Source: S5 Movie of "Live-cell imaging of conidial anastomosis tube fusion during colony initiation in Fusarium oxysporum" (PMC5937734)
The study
The authors use live-cell imaging of the fungus Fusarium oxysporum to test how liquid culture conditions affect microconidia (small oval spores) and the young germlings that grow from them, including their germ tubes and cell fusion.

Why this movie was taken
It tests a change of medium during filming. Microconidia (wild-type strain 4287, as no other is specified) were incubated for 7.5 h at 25°C in 1% potato dextrose broth alone, in a glass-bottomed chamber well. According to the caption, drops of NaNO3 solution were added from a pipette at the 82 s time point; the text gives two 20 µl drops, for about 25 mM final. Single-panel transmitted-light view (brightfield or DIC, not specified), no fluorescent marker. The printed clock runs from 0 to 428 s over 429 frames, about 1 s per frame; the caption instead says one image every 10 s, so the interval is uncertain. Scale bar 10 µm.

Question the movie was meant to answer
Does adding NaNO3 change how the germlings behave in the well, and if so, how and how soon?

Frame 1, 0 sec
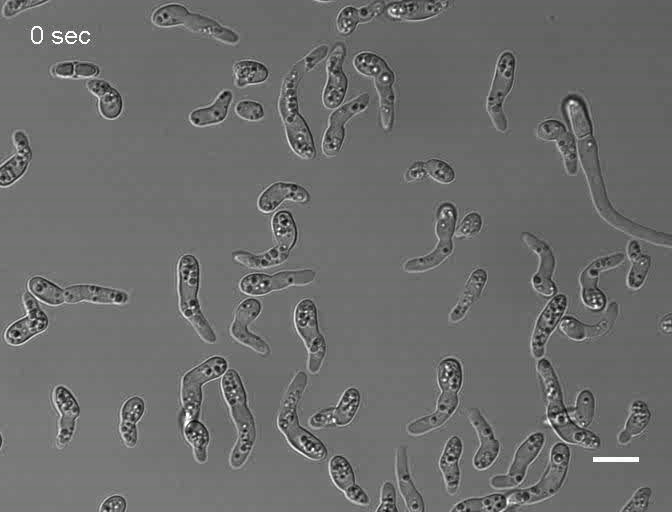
These are young *Fusarium oxysporum* germlings, microconidia that have rehydrated, swelled and begun polarised growth. In filamentous fungi generally, a germ tube extends as turgor pushes out a tip where secretory vesicles deliver new membrane and wall. Germlings can also form conidial anastomosis tubes that home toward each other and fuse, joining individuals into one colony.

After 7.5 h in dilute broth, most spores here have one short germ tube about as long as the spore, often set off by a neck. A few remain ungerminated, and one has already made a long, septate hypha, so germination is not synchronous. Round inclusions crowd many cells, probably vacuoles and lipid reserves.

The germlings are mostly separate. A few touch or overlap, but without a membrane or cytoplasmic marker this is not evidence of fusion. Most are in focus together, so they have settled near the glass; one frame cannot show whether they adhere to it.

The nitrate comes at 82 s. It is a nitrogen source, but also adds ions and a modest osmotic load, so it could alter adhesion, turgor or, more slowly, growth and fusion. The drops will also stir the well, making the preceding 82 s the essential baseline.

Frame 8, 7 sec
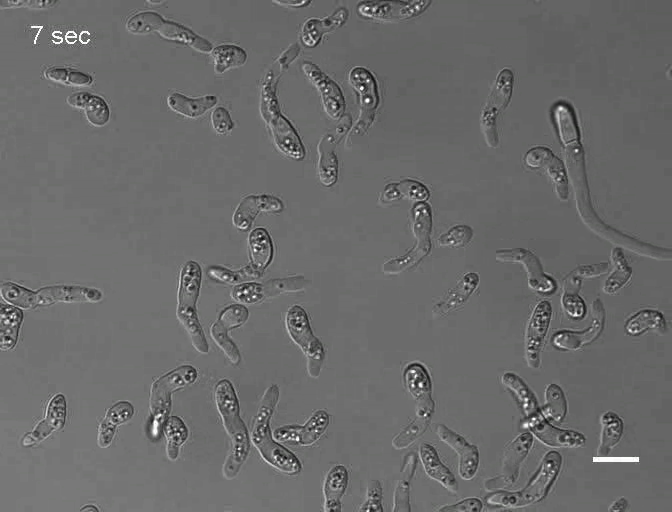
These germlings are not anchored to the glass, which answers the adhesion question left open by the first frame. Most have drifted several micrometres the same way, while also turning and tilting by different amounts. Stage movement would carry all cells equally, but the long hypha has shifted only about 3 µm, while the small germling right beside it and several others have gone 5–7 µm. A freely suspended cell moves with the liquid whatever its size, so the hypha may touch the glass somewhere, or may average an uneven current over its length. *Fusarium* conidia have no flagella, so slow currents in the well probably carry them.

Some neighbours have also parted, including a small spore that lay beside a bent germling, so those contacts were neither fusions nor firm adhesions. The crossed germlings near the scale bar stay together, but entanglement or sticking would explain that as well as fusion.

Inclusions turning from dark to bright reflect a change in focus, not a metabolic switch. No tube growth is measurable. All this precedes nitrate, so loose, mobile germlings are the baseline state in dilute broth.

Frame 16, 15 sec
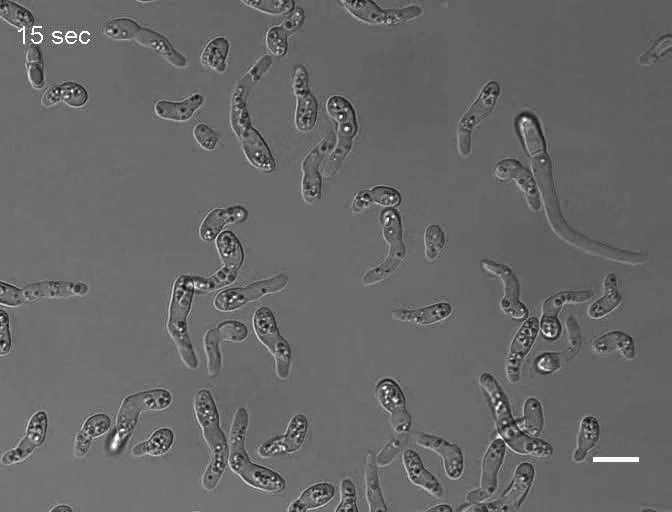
The germlings are still being carried passively, and the long hypha now clearly moves with them. It travels about 8 µm in the same direction, bringing its tip into view, so glass contact was not holding it back. Individuals still move and turn differently: the two-celled spore nearest the clock and a small ungerminated spore swing upright, so a simple stage shift cannot explain everything.

Drift also makes and breaks encounters. One germling's tube slides onto its neighbour and overlaps it within seconds, without visibly lengthening or bending. Homing by anastomosis tubes requires polarised growth, so this is a chance crossing, possibly at different depths. Meanwhile, a rounded cell parts from the end of a germling tube. The crossed group near the scale bar stays together, but that still cannot separate entanglement or sticking from fusion.

This remains the pre-nitrate baseline: weakly held cells whose contacts are largely reshuffled by fluid movement.

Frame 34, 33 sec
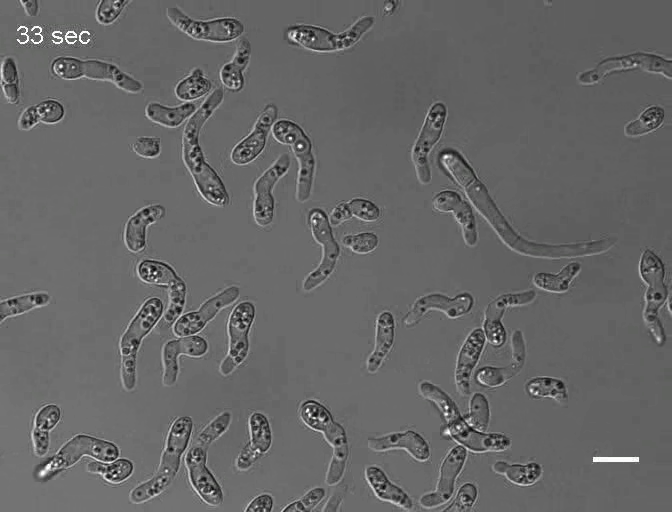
The germlings' contacts keep coming undone as they drift, which shows how weakly these encounters bind them. The tube that had slid over its neighbour clears it within about 6 s, supporting my reading of a chance crossing at different depths. In the cluster below, a germ tube apparently joined to another germling's end tilts, swings away and leaves an open gap, so that contact was not a fusion bridge. A small spore, carried faster than its neighbours, meanwhile comes alongside a bent germling.

The long hypha pivots, its spore end sweeping about 18 µm while its tip moves much less. Such unequal motion suits cells in a slow, uneven current, and fresh germlings enter as others leave. Near the scale bar, two overlapping cells still travel together.

Apparent changes in tube length accompany tilting. At usual fungal germ-tube speeds, 18 s of growth would be well under a micrometre, too little to see here. Nitrate has still not been added.

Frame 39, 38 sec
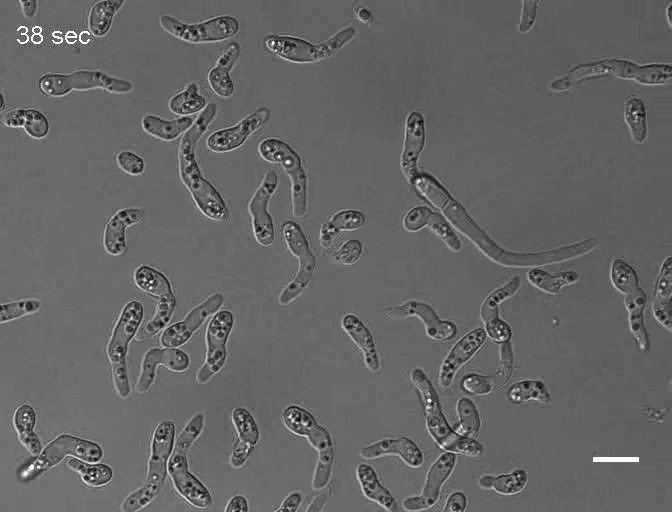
Drift is now bringing the germlings together as readily as it parted them. The long hypha's spore end moves about 7 µm, at least twice as far as its tip, and catches up with the germ tube of the germling above it, so that the two touch or overlap. A smaller germling that has travelled beside the hypha from the start, parting and closing again, also returns close to its flank. The cells come together as whole bodies, with no visible extension or bending toward each other, so these are probably chance contacts rather than homing by anastomosis tubes.

Near the scale bar, the long germling swings steeper while still overlapping the small spore. That change of angle suggests loose crossing or sticking, though fusion is not excluded. Just above, a germ tube dips out of focus beneath its neighbour, so their apparent junction may be an overlap in depth.

The S-shaped germling briefly looked severed at 36–37 s but is whole again, so it did not break. Nitrate is still absent: brief contacts belong to the baseline.

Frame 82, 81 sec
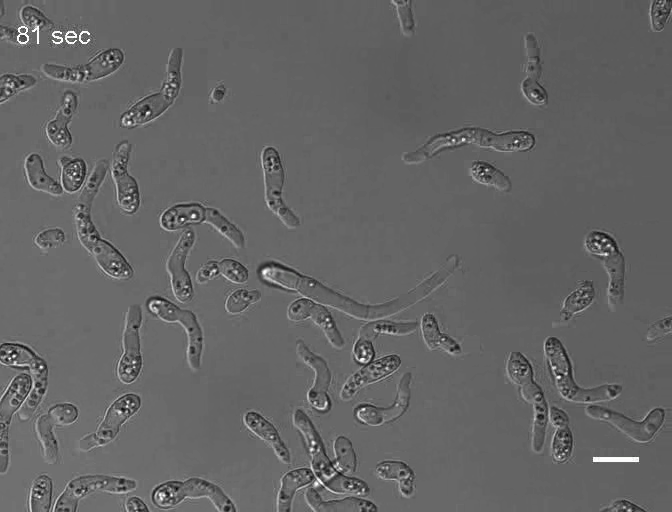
The germlings reach the last second before nitrate still loose in the medium. The long hypha's spore end has been carried about 37 µm and its tip about 31 µm over these 43 frames, a fairly steady drift of 0.7–0.9 µm per frame. That is just under 1 µm/s by the printed clock, or about 0.1 µm/s if the caption's 10 s interval is right. Hardly any cell has stayed put, so firm adhesion to the glass had not developed after 7.5 h in dilute broth alone.

The hypha and the germling above it stay in contact to about 60 s, then separate by 67 s and keep moving apart. That rules out fusion and supports a chance encounter. Likewise, one germling's tube tip meets a bent germling's end and has parted by 74 s, while another's slides from its neighbour's tube to beside its spore as the two rotate. The crossed group near the scale bar keeps much the same arrangement, which still fits sticking, entanglement or fusion. The small germling beside the hypha also stays within a few micrometres of it, but their spacing and angle keep changing, so that pair is probably just carried by the same stream.

No growth is measurable. A nitrate effect on adhesion should therefore appear as cells stopping, once stirring subsides.

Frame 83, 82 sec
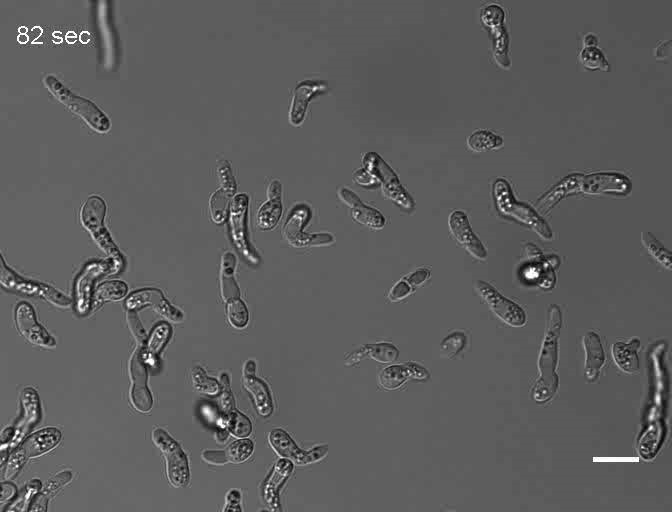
The nitrate drops have probably swept the loosely held germlings away and brought others in, as expected for cells that had not adhered to the glass. The long hypha and its recognisable neighbours are gone, and no germling can be matched confidently across this one-second step. That is a mechanical effect of pipetting rather than a cellular response to nitrate, although a stage shift or a pause in recording could contribute.

The new germlings lie at more varied depths and angles. Several stand nearly end-on, their bodies bright because they act as small lenses, and one tube is far out of focus, which fits cells lifted or tipped by the flow. More of them overlap in clusters, but such sudden contacts come from transport, not homing or fusion.

They are at a similar stage of germination, with no obvious bursting or collapse. Whether nitrate promotes adhesion depends on whether these cells now stop drifting.

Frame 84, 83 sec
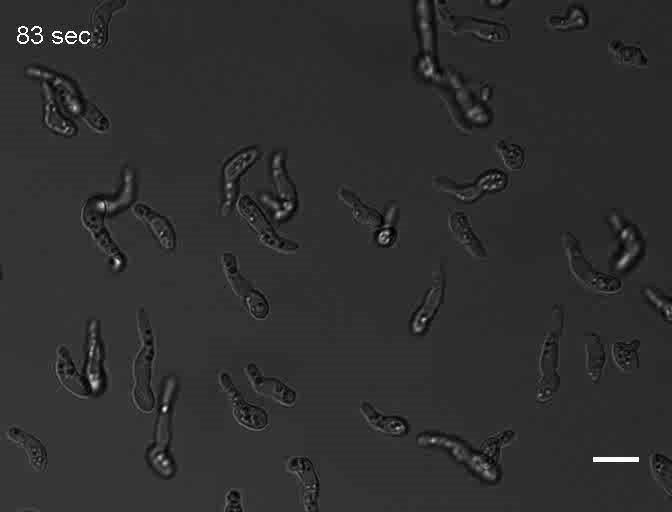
Some germlings are now holding to the glass while their neighbours are swept away, the first clear sign of adhesion. About half a dozen keep their places across a step in which most others are replaced, including the long germling and two small ones above the scale bar. Several, left of centre, seem tethered by the germ-tube tip: the tip stays put while the spore swings around it, as drag would swing a cell anchored at one end.

The timing fits a rapid physical effect. Added ions could screen repulsion between charged wall and glass, letting adhesive material grip; new gene expression or growth would be too slow. However, flow could also have pressed these cells down, or they may already have been attached in an unfilmed area.

The flow also strips away cells overlapping the held germlings, so those contacts were not fusions. The darker field probably reflects pipetting altering the illumination. Lasting hold as the flow settles is the real test.

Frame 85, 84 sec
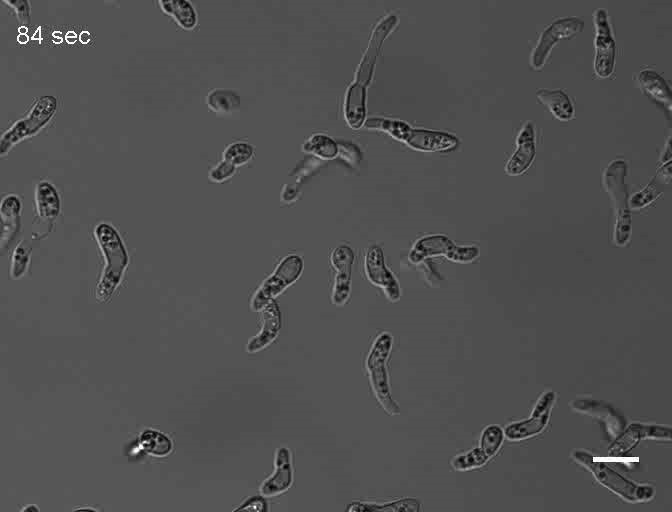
None of the germlings that seemed to hold at 83 s can be recognised now, so my reading of that step as a clear sign of adhesion was premature. Either the flow tore them loose, which would mean a weak grip, or the drops jolted the chamber, the view was moved or refocused, or recording paused. Complete replacement in one step cannot distinguish these, and it says nothing yet about nitrate.

The new germlings mostly lie flat and in focus, with few end-on, as expected for cells close to the glass. A few blurred tubes still rise or dip out of the plane. Their cytoplasm fills the wall with no obvious shrinkage, so there is no sign of plasmolysis; about 25 mM NaNO3 is a mild osmotic load. Inclusions look dark again because focus has changed.

Several cells meet end to end, including a tube tip at the long germling's spore, but they arrived that way. Whether these cells now stay put is the test of adhesion.

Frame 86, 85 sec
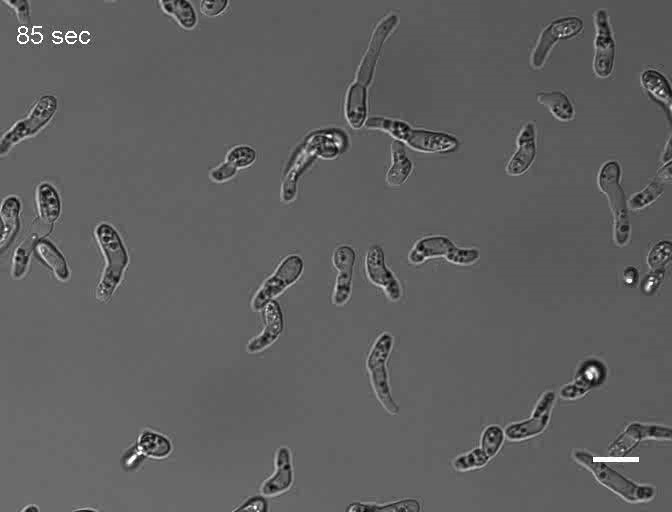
Most germlings are now holding their places, the best sign so far that they have gripped the glass. About two dozen, including the long germling and the end-to-end pairs, shift by well under a micrometre, whereas baseline drift was just under 1 µm each second. Still water alone is an unlikely explanation: loose cells are still moving among them, with a small germling newly beside the long germling's neighbour, others appearing at the right, and several blurred ones gone.

Grip looks partial in some cells. The slender germling at the right keeps its tube tip fixed while its spore swings about a micrometre, and the arched germling at the centre comes into better focus around a steady tip, perhaps as it settles.

Onset within seconds of nitrate on the printed clock favours a physical change, probably ions screening wall-glass repulsion, over gene expression. Cells pressed down by the pipetted flow remain an alternative, and one step cannot show lasting adhesion.

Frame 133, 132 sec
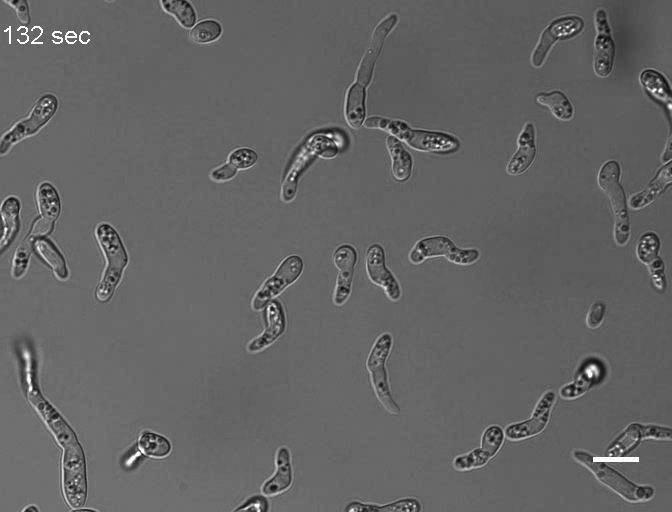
The germlings have kept their hold for 47 s, the lasting adhesion that one step could not show. Nearly all those gripping at 85 s stay within about a micrometre, when baseline drift would have carried them about 40 µm.

Cells are also still joining them. The small germling near the right edge swings flat and holds by 93 s; an ungerminated spore slides about 5 µm, then stops beside a germling by about 108 s. A long hypha, out of focus at 124 s, lies mostly flat by 132 s with its tip still raised, so it is sinking onto the glass, not growing.

Another ungerminated spore keeps tumbling and wandering over several micrometres. The liquid is therefore not motionless, though probably calmer than before, and contact does not hold every cell at once. This supports ion-assisted wall-glass adhesion, but cannot separate nitrate from other ions or pipetting.

The end-to-end pairs persist, but with both partners held, that is not evidence of fusion. No growth is measurable.

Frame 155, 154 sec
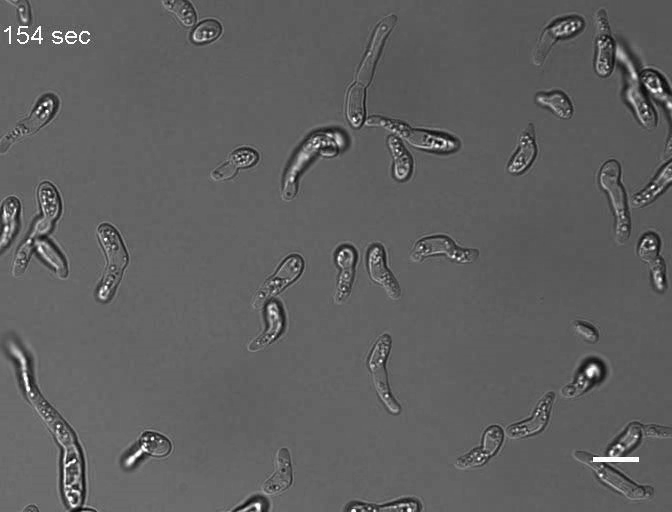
The germlings' hold persists for another 22 s, about 70 s in total, and the layer is still gaining cells. A new germling arrives near the right edge within 4 s and stops beside its neighbours. Its spore then stays within about a micrometre while its tube remains raised and blurred, so it is probably held at the spore end. That differs from the earlier tip-held cells, suggesting the grip is not confined to the growing tip.

The long hypha's raised end swings about 3 µm sideways while its spore end stays fixed. This fits a partly attached cell settling, not growth.

The ungerminated spore still tumbles and wanders a few micrometres without being swept away. Brownian motion could explain much of this, so the liquid here is probably calm. Stillness alone is therefore weaker evidence of adhesion than I implied, though the free spore beside motionless germlings still supports it.

Inclusions brighten throughout the field at 154 s because focus shifts, not because cells respond to nitrate. No tube growth or new fusion is visible.

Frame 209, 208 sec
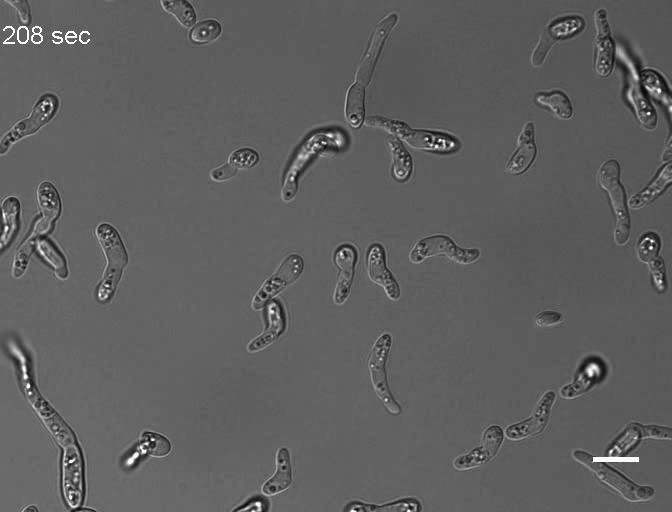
The germlings remain anchored about two minutes after the nitrate on the printed clock, with nearly all holding within a few tenths of a micrometre for another 54 frames. The free ungerminated spore is an internal control: it keeps turning and wanders 1–6 µm every 9 frames, reversing direction and ending about 9 µm away. That fits Brownian motion with perhaps a weak current, so the still germlings beside it are probably attached, not merely sitting in calm water.

Attachment need not run along the whole cell. The long hypha's tip and several germ tubes stay raised while their other ends hold, so my picture of the hypha progressively sinking no longer fits; it now looks stably attached along part of its length.

No tube lengthens measurably, and neighbouring ends show no new fusion, so the hold does not depend on growth during this stretch. Missing growth does not settle the frame interval. Little time may have passed, or tips may have paused after the change of medium; at a tenth of a micrometre per minute, nine minutes would add only about 1 µm. Inclusions darken with slow focus drift.

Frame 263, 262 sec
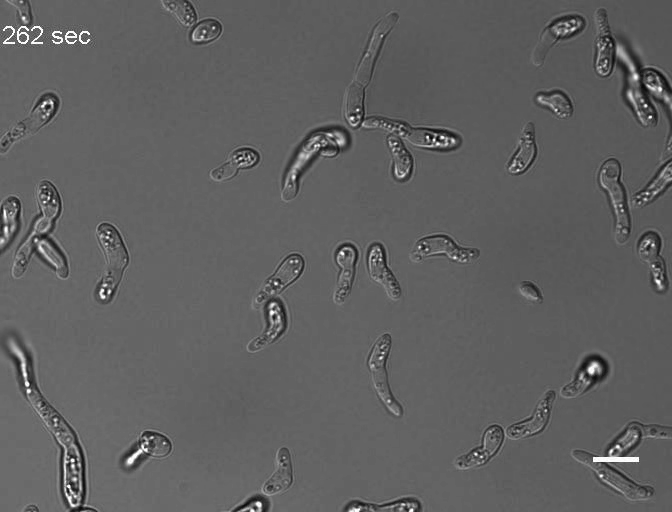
The germlings remain attached three minutes after nitrate on the printed clock, and none is lost or gained over these 54 frames. Nearly all hold to within about a micrometre, including those with a raised tube or tip, so a partial grip is enough to keep a cell in place.

Growth is now just measurable in one of them. The slender central germling's lower tip moves out by about 0.8 µm while its other end holds, probably by tip extension, though the long upper hypha and the long germling by the scale bar show no clear change. A micrometre a minute would be fast for so young a germ tube, but 0.8 µm would be ordinary in nine minutes.

The ungerminated spore is still free. It moves about 3–7 µm every 9 frames, reverses repeatedly, stands on end at 244 s and finishes only about 7 µm away. A spore this size should diffuse roughly 2 µm in 9 s, so either a weak current helps, or frames are farther apart than the clock says. Together with the growth, that leans toward the caption's longer interval. The spore's persistent freedom could mean that ungerminated walls grip less well, but another such spore stopped earlier. No new fusion is visible.

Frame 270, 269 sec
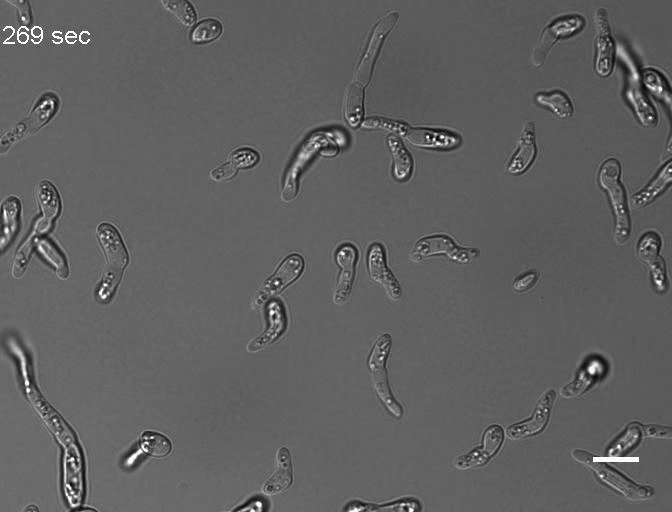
The germlings stay fixed to the glass over these 7 frames, with none lost, gained or visibly lengthened. Cells with a raised tube or tip hold as steadily as those lying flat, so a partial grip still suffices.

The informative cell is the ungerminated spore. It tumbles from one slant to nearly the opposite one, its end brightening briefly as it tips out of plane. It moves about 1–3 µm between images, doubling back repeatedly, and finishes only 2–3 µm from its start. Such reversals fit Brownian motion in calm liquid better than the weak current I invoked at 262 s. That strengthens its value as a control: thermal jostling still moves a free cell, while nearby germlings resist it.

Many of those steps are large for one second, when I would expect roughly 0.6 µm, so they lean further toward the caption's 10 s interval. So few frames are too short to show growth on either timescale. How fast adhesion began after nitrate therefore hangs on the interval: about 3 s by the clock, about 30 s by the caption.

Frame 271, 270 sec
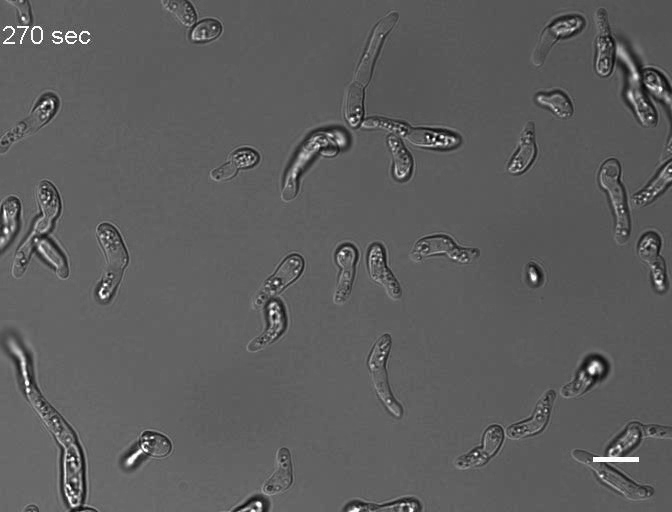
The germlings stay anchored, and only the ungerminated spore moves. It shifts about 2 µm, swings from a shallow slant to nearly upright and tips partly out of the plane, so its outline shortens and its centre brightens as the spore acts as a small lens. Its neighbours keep the same focus and inclusions, so this is the spore's own tumble rather than a focus shift or a response to nitrate. It can apparently turn about any axis, so no part of its wall seems firmly tethered, whereas the nearby germlings are held against the same jostling.

The turn offers a second check on timing. By rough estimate, Brownian motion should rotate a spore this size about 10° in 1 s and 30° in 10 s. A swing of roughly 50° is thus surprising for one second and, like its large steps, leans toward the caption's longer interval, though one tumble is weak evidence and a slight local current could contribute.

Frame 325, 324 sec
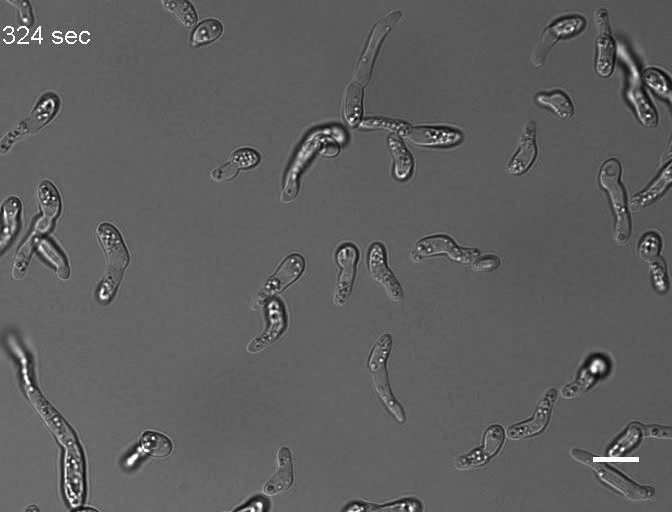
One of the held cells is now germinating. The rounded spore near the upper edge, which slid up beside a germling and stopped soon after the drops, is smooth at 270 s, pointed at one end by about 300 s and carries a small knob by 324 s. Its body and orientation hold steady, so this is probably a germ tube breaking out rather than an old bud turning into view. Other tips keep extending: the slender central germling's lower end by about 1 µm and the long upper hypha's by about 0.8 µm, while their opposite ends hold. Such growth is fast for 54 s but ordinary for nine minutes.

The free ungerminated spore meanwhile drifts into a germling, a chance encounter. It wanders in steps of up to nearly 3 µm per image, moves off and comes back, and reaches the arched germling's tube tip by 315 s. The tube neither visibly bends nor extends toward it, so nothing suggests homing or fusion. By 324 s the spore has turned and lies along the tip. It is therefore not rigidly held, though the walls may be starting to stick; staying put would be the test.

The germlings otherwise remain anchored, with none lost.

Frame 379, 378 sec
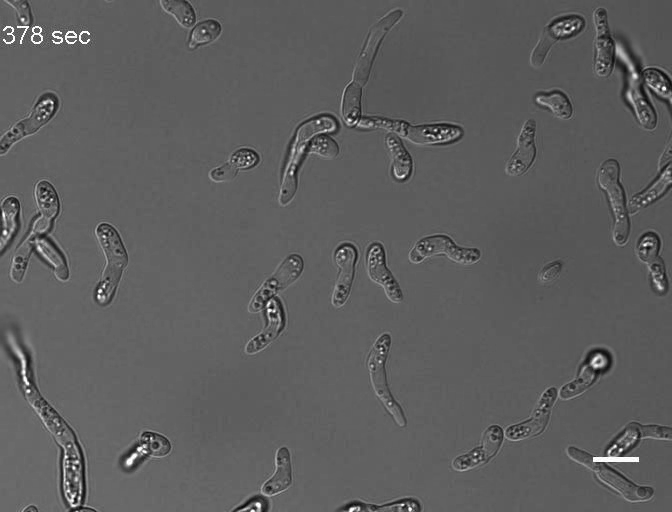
The anchored germlings are growing and settling onto the glass. The slender central germling's lower end, the long upper hypha's tip and one end of the long germling by the scale bar each extend by about 0.8–1.1 µm, in different directions and at a steady pace, so neither a shared shift nor the focus step near 355 s explains it. The held spore's new germ tube lengthens as well. Near the scale bar, a short germling with a raised, lens-bright spore closes a gap of about 1 µm, and its tube tip meets the neighbour's tube tip by about 378 s. Both cells were held first, so growth, not drift, makes this contact; it is not evidence of homing or fusion.

The hooked germling's raised spore end comes down between about 340 and 360 s, baring the small germling it had covered. A cell held by its tube can thus gain contact later along its length.

The free spore's contact with the arched germling does not last, so my suggestion that their walls might be starting to stick no longer fits. A gap opens within a few frames, and the spore tumbles away in steps of about 1.5–4 µm every 9 frames, ending roughly 14 µm off. Touching a germling does not capture this cell.

